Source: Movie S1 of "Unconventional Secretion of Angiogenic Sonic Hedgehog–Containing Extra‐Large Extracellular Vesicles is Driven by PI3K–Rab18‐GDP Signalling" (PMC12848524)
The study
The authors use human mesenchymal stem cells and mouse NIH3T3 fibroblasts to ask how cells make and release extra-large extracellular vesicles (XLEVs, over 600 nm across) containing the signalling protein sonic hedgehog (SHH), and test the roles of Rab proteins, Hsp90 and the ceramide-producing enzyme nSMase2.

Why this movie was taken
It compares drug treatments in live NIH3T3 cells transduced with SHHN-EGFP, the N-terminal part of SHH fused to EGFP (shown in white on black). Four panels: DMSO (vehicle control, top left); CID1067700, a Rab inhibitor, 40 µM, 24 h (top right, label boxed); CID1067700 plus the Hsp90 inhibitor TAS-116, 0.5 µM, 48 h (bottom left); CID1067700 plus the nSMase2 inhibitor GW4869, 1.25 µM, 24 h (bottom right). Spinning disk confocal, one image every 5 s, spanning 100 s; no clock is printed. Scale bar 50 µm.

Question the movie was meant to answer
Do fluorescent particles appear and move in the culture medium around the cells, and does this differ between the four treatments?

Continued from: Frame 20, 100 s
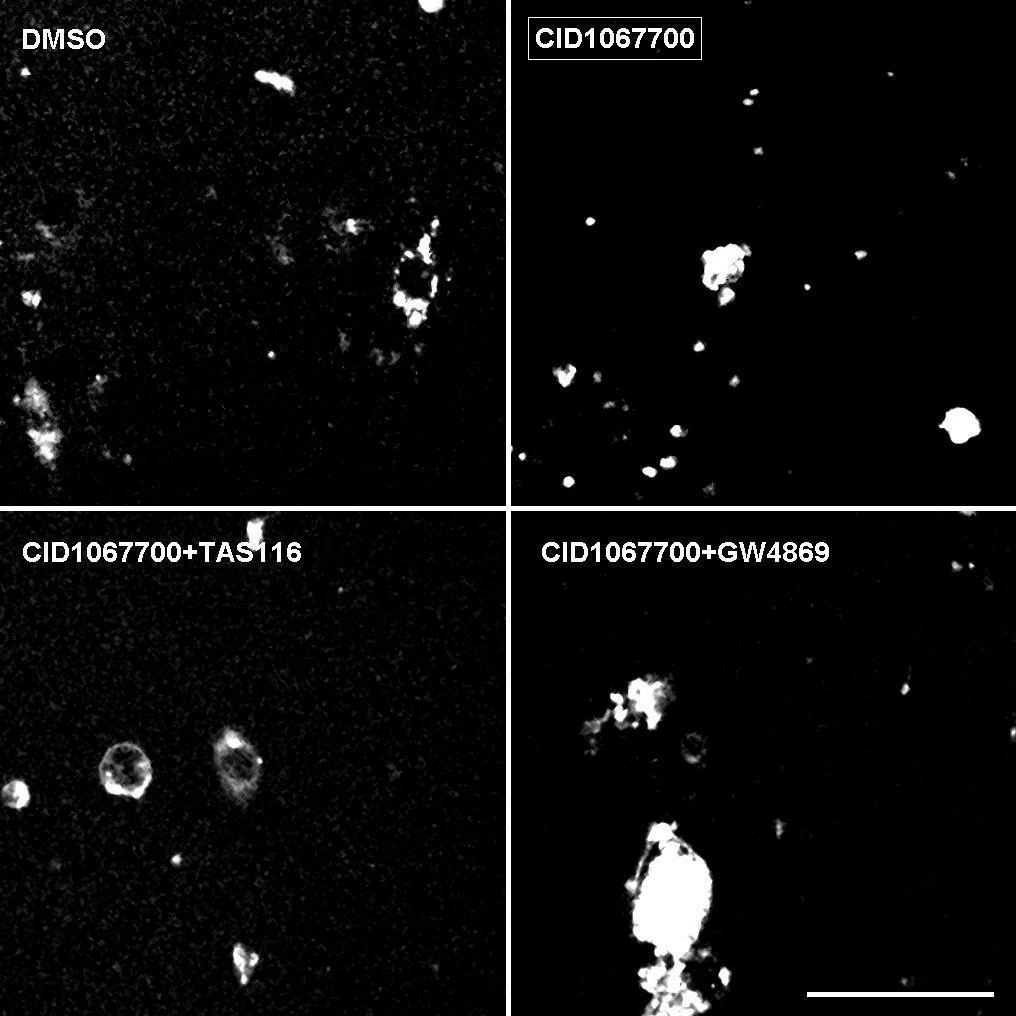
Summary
NIH3T3 fibroblasts send SHHN-EGFP through secretory and endosomal compartments, and some cargo leaves in large vesicles. Rab inhibition could redirect it from lysosomes toward release; in other cells, losing Rab7 raises large-vesicle secretion (PMC10439183), and Hsp90 and nSMase2 support vesicle exocytosis and budding in other work. At 0 s all four cultures held SHHN in cell-sized bodies, and CID1067700 alone already showed many separate particles. By 26 s some particles in every panel were moving. Slow flow carried particles in three panels throughout: with TAS-116 about 26 µm in 74 s, with GW4869 about 26 µm in 53 s, and in DMSO about 12 µm from 26 to 74 s, each panel with its own direction. Under CID1067700 there was no net drift; particles wandered slowly, entered or left focus, or stayed fixed, with the richest views at 53-68 s. The cells' overall SHHN pattern changed little and no detachment was seen, so release probably preceded imaging. The central CID1067700 body crept about 4 µm and changed outline while the other large body stayed put.

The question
The movie answers this partly. SHHN particles appear and move around cells in all four treatments, including DMSO (26, 58 and 74 s). They are clearly most numerous under CID1067700: at 58 s roughly 15 compact particles, against about three to five in each other panel; 0 and 100 s again put CID1067700 first. Adding TAS-116 or GW4869 gives fewer, consistent with Hsp90 and nSMase2 supporting release. Release itself is never seen. In the companion light-sheet movie one bright SHH vesicle stays at a cell's surface for about six minutes or more, so 100 s is probably too short to catch it. Appearances mostly reflect focus, and one field per treatment differs in visible cells and expression. Background grain shows, and grows, in DMSO and TAS-116 but hardly under CID1067700, so display scaling probably differs, though a raised gain in DMSO should not hide particles. TAS-116 also ran 48 h rather than 24 h. True particle size and vesicle identity are not established.

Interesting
The mobile CID1067700 particles move slowly but are not evidently caged. Their mean squared displacement keeps rising nearly linearly to about 40 s, giving roughly 0.1 µm²/s, several-fold less than expected for free spheres of their apparent 1-3 µm. Drag near the substrate or weak binding could slow them; SHH associates with extracellular matrix rich in heparan sulphate (PMC8052667). Moderately sure of the slowness, not the cause; track faster in 3D, with and without heparinase.

The elongated DMSO body turns through about 70° from 0 to 100 s and looks beaded at 58 s. It could be a vesicle chain or cell fragment pivoting on a tether in flow, although Brownian rotation alone could turn a free rod this long by around 40°. The rotation is clear, its cause is not; stop flow and add membrane dye.

With GW4869, a dim body between the vesicle cluster and the loaded cell gradually resolves into a hollow ring about 7 µm across, faint early and clear by 58 s, while a strand of dim beads beside the cluster also brightens. The ring could be a giant vesicle or a dying cell's rim. A focus shift could reveal both, or SHHN could be spreading along a process. Identity is uncertain; test with membrane, nuclear and annexin V labels in z-stacks.

